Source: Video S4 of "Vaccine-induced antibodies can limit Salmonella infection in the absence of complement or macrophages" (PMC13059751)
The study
The authors immunize mice with outer membrane vesicles (OMV) from Salmonella Typhimurium (STm), challenge them with live STm, and examine the parts played by antibodies, complement and phagocytic cells.

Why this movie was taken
It is intravital microscopy of the exposed liver of an anaesthetised male C57BL/6 mouse, 14 days after 1 µg OMV. Video S3 is the non-immunized liver counterpart. Single panel. Green = STm expressing GFP, about 10^7 CFU injected intravenously at time zero, once recording had started. Blue = F4/80 (macrophages); red = Ly6G (neutrophils); both labelled by antibodies injected intravenously 30 min before imaging. A diffuse green background also fills the tissue; the paper does not say what it is. Inverted Leica SP8 microscope. The printed clock runs from 0 to 10 min 56.8 s over 120 frames, about 5.5 s apart if evenly spaced. Scale bar 74.3 µm.

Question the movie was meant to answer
In the first minutes after injection, where are bacteria seen in the liver of an immunized mouse, do they move or stay in place, and which labelled cells, if any, are they associated with?

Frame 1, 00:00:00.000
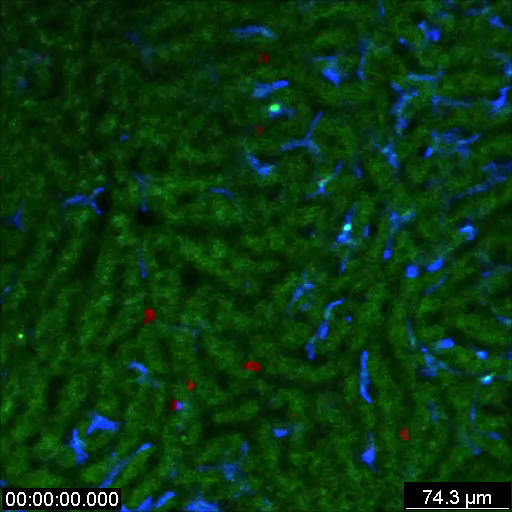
The liver filters blood through sinusoids, narrow channels between plates of hepatocytes. Here the diffuse background, probably hepatocyte autofluorescence, outlines the plates, and the darker lanes between them are likely sinusoids. Kupffer cells, the resident macrophages, live inside these channels and reach into the flow. The F4/80-positive cells fit that description, being elongated or branched along the lanes. They are unevenly spread, dense on one side of the field and sparse on the other; in other livers they lie mainly toward the portal vein [PMC9271789], but no zone can be assigned here. Only a handful of Ly6G-positive neutrophils are present, small and compact, as expected of a liver with little neutrophil recruitment.

In other work, Kupffer cells catch blood-borne bacteria using complement, scavenger and Fc receptors, with C3 coating especially important for Gram-negative bacteria [PMC13722319]. Two weeks after OMV, this mouse may carry antibodies that coat STm and aid capture, so the movie probes where injected bacteria stop and beside which cells.

The clock reads zero, yet four compact GFP-channel spots are already present, three overlapping F4/80-positive cells and one apart from any labelled cell. They could be the first arrivals, or autofluorescent material in macrophages; the largest, several micrometres across, exceeds a single bacterium. They are the baseline against which later arrivals must be counted.

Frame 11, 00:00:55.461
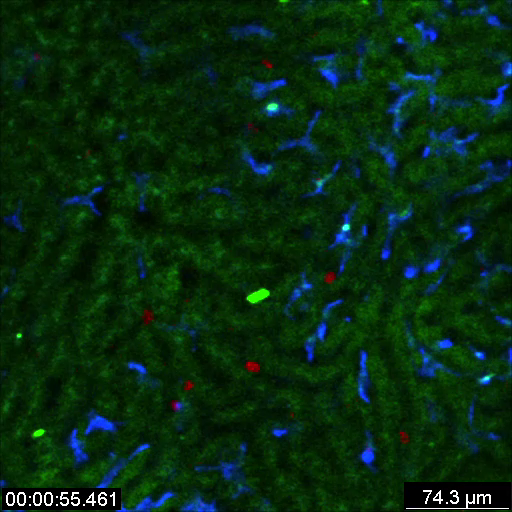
The injected STm have now reached this liver field. They first appear at about 50 s, including two patchy bodies, one of them against the flank of an F4/80-positive cell, and both are gone 5 s later. At 55 s intensely GFP-positive bodies lie at four new places: one large, one smaller, and two cut off by the field's edge. Neither complete body overlaps an F4/80-positive or Ly6G-positive cell. So the first bacteria are passing through, and even touching a macrophage did not hold one. The large body is roughly 16 µm long, far too big for one *Salmonella*; it may be a clump, perhaps formed in the inoculum or by antibodies, or bacteria smeared by flow during the scan.

The baseline spots stayed on the same cells throughout, so pre-existing autofluorescence now looks likelier than first arrivals, though held bacteria remain possible.

A neutrophil appeared beside an F4/80-positive cell at about 33 s and settled there by 38 s. It preceded the visible bacteria, so it probably reflects ordinary patrolling or brief arrest in a sinusoid. The Kupffer cells keep their positions and shapes, as expected of sessile cells.

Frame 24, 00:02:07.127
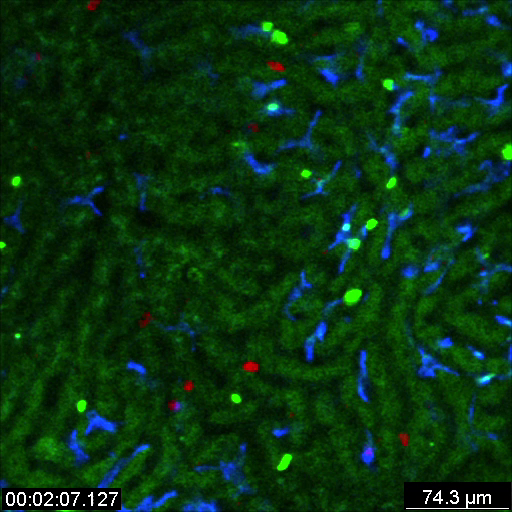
The sinusoids have gone from letting bacteria through to holding some of them. The large GFP body seen at 55 s was gone by 61 s, so it was passing, as were most others seen up to about 90 s. An early exception, beside an F4/80-positive cell since 61 s, is still there. Between about 99 and 105 s, three more stopped, one overlapping an F4/80-positive cell and a large one at another's tip; all remain. Others appeared later, too recently to judge.

The Kupffer cells have hardly moved, so flow probably delivers bacteria to them. Antibody and complement on STm could engage their receptors, but slow flow or size trapping is also possible: one body stopped since about 110 s touches no labelled cell, and neither does another stopped since 121 s. Proximity does not show uptake.

The held large body still spans about 13 µm, so scan smear alone cannot explain its size; clumping fits better, though bright signal may enlarge it. Neutrophils hold no obvious bacteria, and one near this body left by 116 s.

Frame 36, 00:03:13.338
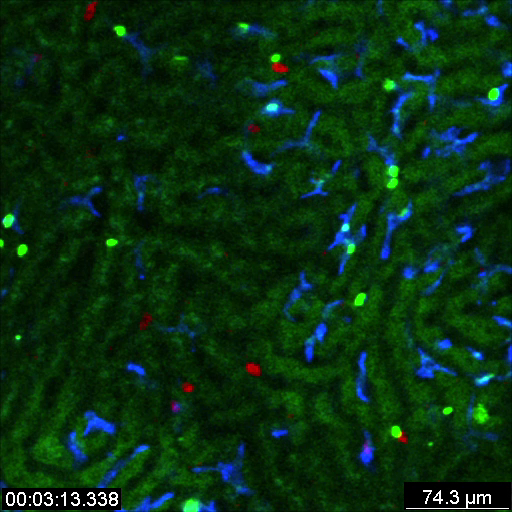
Capture is building up, though not every contact lasts. Between 2:18 and 2:40 GFP bodies lodged on or at the tips of three F4/80-positive cells and stayed, one directly above an earlier arrest. On a fourth, a bright body held from about 2:12 collapsed between 2:29 and 2:45 to a faint, irregular patch that is still there; most of the bacteria may have left, moved out of plane, or lost GFP. Others reached macrophages only recently. Two bodies touching no labelled cell held still for about 33 and 44 s, then moved on, so slow flow or trapping alone seems weaker, as Kupffer-cell receptors might predict. Binding by antibody or complement remains untested.

A neutrophil has now held a bacterial body at its border since about 2:29. It was already stationary there, so the bacteria came to it; it may bind them or simply obstruct the channel. A second contact is too new to judge.

The large body lost nearly half its area between 2:07 and 2:18, shifting about 7 µm off the macrophage tip. At 2:12 GFP flashed over a neighbouring macrophage for one frame, so it may have shed bacteria; engulfment is not shown. Other bodies still pass through.

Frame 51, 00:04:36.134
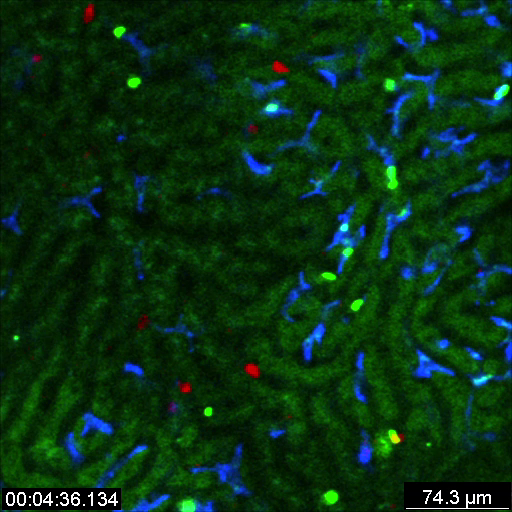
Passing bacteria have become about half as frequent since 3:13, as falling numbers in blood would produce, and the liver is keeping most of what it has caught. At the F4/80-positive cells, most earlier bodies stay put and two stacked ones now merge, either packed closer by flow or drawn in. Near the field's edge, a body shifted about 8 µm onto a macrophage process by 3:19 and stayed, suggesting tighter attachment or the start of uptake, though overlap cannot prove it is inside.

Contact does not guarantee capture: one body left its macrophage by 3:19, and another crept about 9 µm across a macrophage from 3:35 to 3:57 and was gone by 4:08, so it was attached loosely enough for flow to drag it off. Conversely, a body clearly touching no labelled cell has held since 3:41. This weakens the earlier contrast between secure contacts and solitary stops; local trapping or unlabelled endothelium could contribute.

One neutrophil's overlap with its bacteria has grown since about 3:41, so it may be spreading over or engulfing them; stacking in depth is also possible. The second neutrophil's contact was gone by 3:30, which fits chance passage.

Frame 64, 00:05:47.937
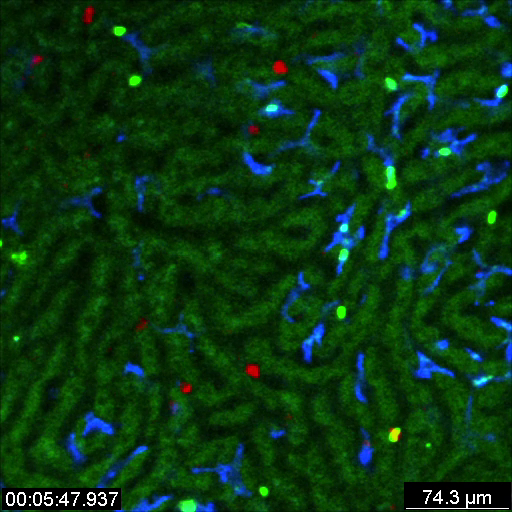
The macrophages keep nearly all their established bacteria. At one, the faint patch left by an earlier body is fading, so that holding is being lost from view. In two places, the upper part of the merged stack and a body that shifted about 3 µm, GFP now overlaps F4/80 more fully. Receptor-driven engulfment could do this, but F4/80 signal is strengthening across much of the field, including on several macrophages without bacteria, so label build-up or a slow change of plane could produce it too. A body that reached another macrophage at 5:09 lay about 10 µm farther along it by 5:25 and has stayed.

The large body crept about 12 µm toward a macrophage process over roughly a minute, far slower than blood flow or swimming. It may be loosely tethered and dragged, or carried by an unlabelled crawling leukocyte.

GFP now covers most of the visible Ly6G of the bacteria-holding neutrophil, which strengthens the case for engulfment, though stacking in depth would look the same.

Of bodies touching no labelled cell, one remains held, but another left by 5:25 after at least 22 s. Passing bodies continue, so bacteria remain in circulation.

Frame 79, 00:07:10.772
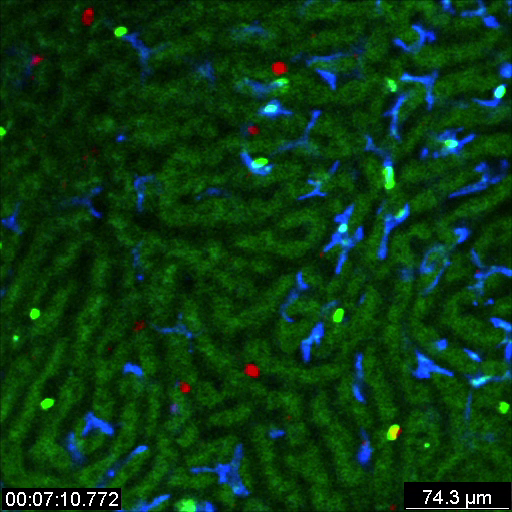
The macrophages' hold is deepening at some sites but failing at others. On one branched macrophage, GFP moved about 8 µm from the border into the F4/80-positive body by 6:43 and now overlaps it more fully, which fits receptor-driven engulfment or bacteria carried across its surface. At another, a body that had sat on the cell since 1:39, and whose overlap with F4/80 had seemed to be growing, slid off its process by 6:10 and was gone by 6:26. More than four minutes of overlap was therefore still reversible surface attachment, which weakens my engulfment reading there. The remaining compact bodies on macrophages stayed.

A previously unloaded, cup-shaped macrophage has held a new body since 6:54; a second contact, near a neutrophil, is too recent to judge.

The bacteria-holding neutrophil again shows Ly6G alongside GFP, with only partial overlap. This weakens my earlier case for engulfment; attachment or stacking remains possible.

A body touching no labelled cell, held since 3:41, turned patchy at 6:26 and was gone by 6:43, probably detached. New bodies keep appearing, so clearance remains incomplete.

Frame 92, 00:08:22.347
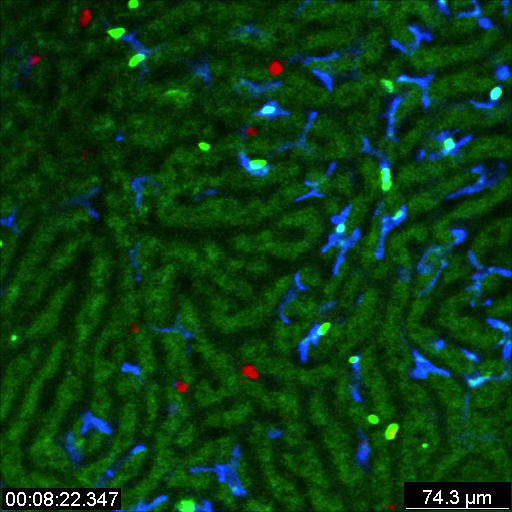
The Kupffer cells are still adding bacteria, and no compact body established at an F4/80-positive cell has been lost. A macrophage already carrying bacteria at one tip has held a second body lower down since 7:49, so its surface is not saturated. Another has held a small body at its tip since 7:38, but a second that touched it at 8:05 had slipped past by 8:11 and was gone by 8:17, so even contact on an already loaded cell can fail.

The large body, which had rested a few micrometres off macrophage processes for six minutes, shifted about 12 µm onto a macrophage's tip, mostly between 8:00 and 8:11. The macrophage barely moved, so flow may have released and re-caught the bacteria, or a process pulled them in. Uptake is not shown.

The contact near a neutrophil was gone by 7:16, suggesting brief attachment or passage. On the bacteria-holding neutrophil the GFP area has grown while visible Ly6G has shrunk beneath it; bacteria may be gathering there or the cell turning, so engulfment is unresolved.

A streaky GFP patch has persisted since 7:32 away from labelled cells, probably held while wobbling or slightly out of focus. Short-lived bodies elsewhere show that bacteria still circulate.

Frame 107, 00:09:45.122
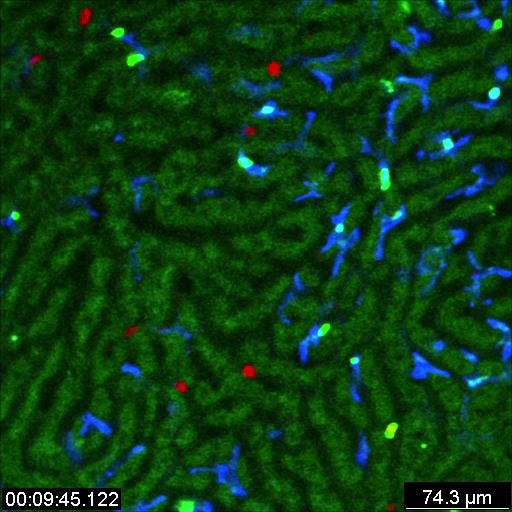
The macrophages are still gaining and shifting bacteria. In a cup-shaped F4/80-positive cell, the GFP body that had rested in the cup moved about 8 µm onto one arm between 9:01 and 9:17, and now overlaps it more fully. The cell kept its position, so the bacteria moved relative to it. At 9:06 the body lay between cup and arm with little F4/80 over it, so sliding or release and re-capture on the surface fits better than steady internalization.

A previously unloaded macrophage near the field's edge has held a body since 9:28. A body had been lodged at the edge about 17 µm away and was last seen there 5 s earlier, so this is probably a transfer by flow. Another macrophage's new contact at 9:45 is too recent to judge. A contact at 9:01 was gone by 9:17, and a body passing close to another macrophage at 8:50 was gone by 9:01, so encounters often fail.

Otherwise, established bodies at macrophages remain. The neutrophil still holds its bacteria; nearly all its visible Ly6G lies within a broader GFP area, which neither proves nor excludes uptake.

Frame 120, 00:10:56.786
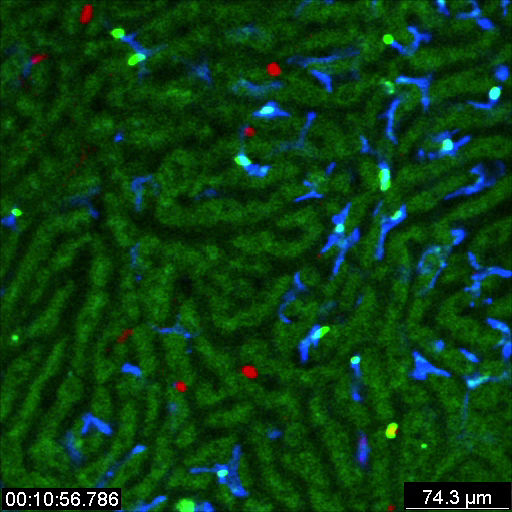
The F4/80-positive macrophages are mostly keeping what they caught, while flow still brings new bacteria. Established bodies remain, including the one in the cup-shaped cell and the one held near the field's edge since 9:28. The contact that was new at 9:45 was gone by 9:56, another failed encounter. At the end, GFP overlaps a previously unloaded branched macrophage, where it has been since 10:51; a body lay about 9 µm away at 10:45, so this may be the same bacteria captured. Another body has just reached a macrophage tip. Neither can yet be called stable, and several bodies elsewhere appeared only briefly.

On the bacteria-holding neutrophil, GFP still extends beyond the visible Ly6G, leaving uptake unresolved. Faint Ly6G flickers over a macrophage without visible bacteria, as it has on and off since the first minute, so it does not mark a neutrophil newly crawling across it.

Over eleven minutes, most lasting arrests were at macrophages that barely moved, and about a dozen bodies remain there. One is held at a neutrophil, and the bodies that stopped clearly away from labelled cells mostly left. This fits receptor-mediated capture from flow, but the movie alone cannot show that vaccine antibodies cause it, or that bacteria are internalized or killed.

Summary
The liver's sinusoids bring blood-borne bacteria past F4/80-positive macrophages, which fit Kupffer cells anchored in the channels. Compact GFP-channel spots present at 0:00 kept their places, so they are probably autofluorescence and should not be counted as captures. Injected STm appeared from about 50 s; most early bodies passed through. Lasting arrests began at macrophages from 61 s and accumulated from about 1:39, with more at 2:18–2:40 and later. From about 2:29, one already stationary neutrophil held bacteria to the end. Short-lived bodies became about half as frequent after 3:13 but never stopped, so bacteria remained in circulation at 10:56. Holding was not always final: one body left a macrophage by 6:26 after more than four minutes, although its overlap with F4/80 had grown, and another collapsed to a fading patch. Other bodies shifted several micrometres into fuller F4/80 overlap (about 5:09–7:00 and 9:01–9:17), as engulfment or surface sliding would produce. F4/80 signal also strengthened across much of the field, including on several macrophages without bacteria, so growing overlap alone is weak evidence of uptake. The macrophages stayed nearly fixed, so flow probably delivered the bacteria. Antibody- and complement-receptor capture, known from other work [PMC13722319], is plausible but not tested here.

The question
The movie answers it largely for location. Within minutes, bacteria are seen both passing through and arrested. Of about twenty arrests lasting roughly 30 s or more, about two thirds are on or beside F4/80-positive macrophages, one is at a Ly6G-positive neutrophil, and the rest touch no labelled cell and mostly leave. Held bodies usually stay for minutes, though some creep, shift along the cell or detach. Comparing 0:00 with 2:07 shows arrival; 5:47, 8:22 and 10:56 show retention, including the stacked bodies and the neutrophil's cargo. In the non-immunized liver (Video S3), far more bodies are visible, roughly 40 per frame against 14–18 here from about four minutes on; only about three in ten touch F4/80, and passing bodies do not become scarcer. That contrast fits better macrophage capture and faster clearance after OMV, but it is one movie each, and dose, field and plane could differ. Internalization and killing are not shown.

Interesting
1. STm travels and arrests in bodies often 8–12 µm long, much larger than one bacterium. Bodies in the non-immunized liver are the same size (median about 9 µm in both), so vaccine antibodies are not needed to explain it. Inoculum aggregates, or single bacteria enlarged by bright, saturated signal, are likelier. Imaging the inoculum at the same settings, then injecting filtered single cells, would test this.

2. Macrophages load unequally: one holds two bodies at separate places along its length while many neighbours stay empty. Unequal loading is clear in this plane, but whether flow or receptor level causes it is uncertain. Tracking plasma flow and receptor staining in three dimensions would separate these.

3. Two bodies at macrophages lost their compact form. One, compact at 2:07 and 5:47, is smaller and beaded at 8:22 and 10:56; another collapsed within about 15 s near 2:35 into a patch that had faded out by about 7:00. They could be breaking up or losing GFP through acidification or damage, but partial detachment or a change of plane is equally possible; confidence is low. Z-stacks with an acid-stable second bacterial label and a viability reporter would help.

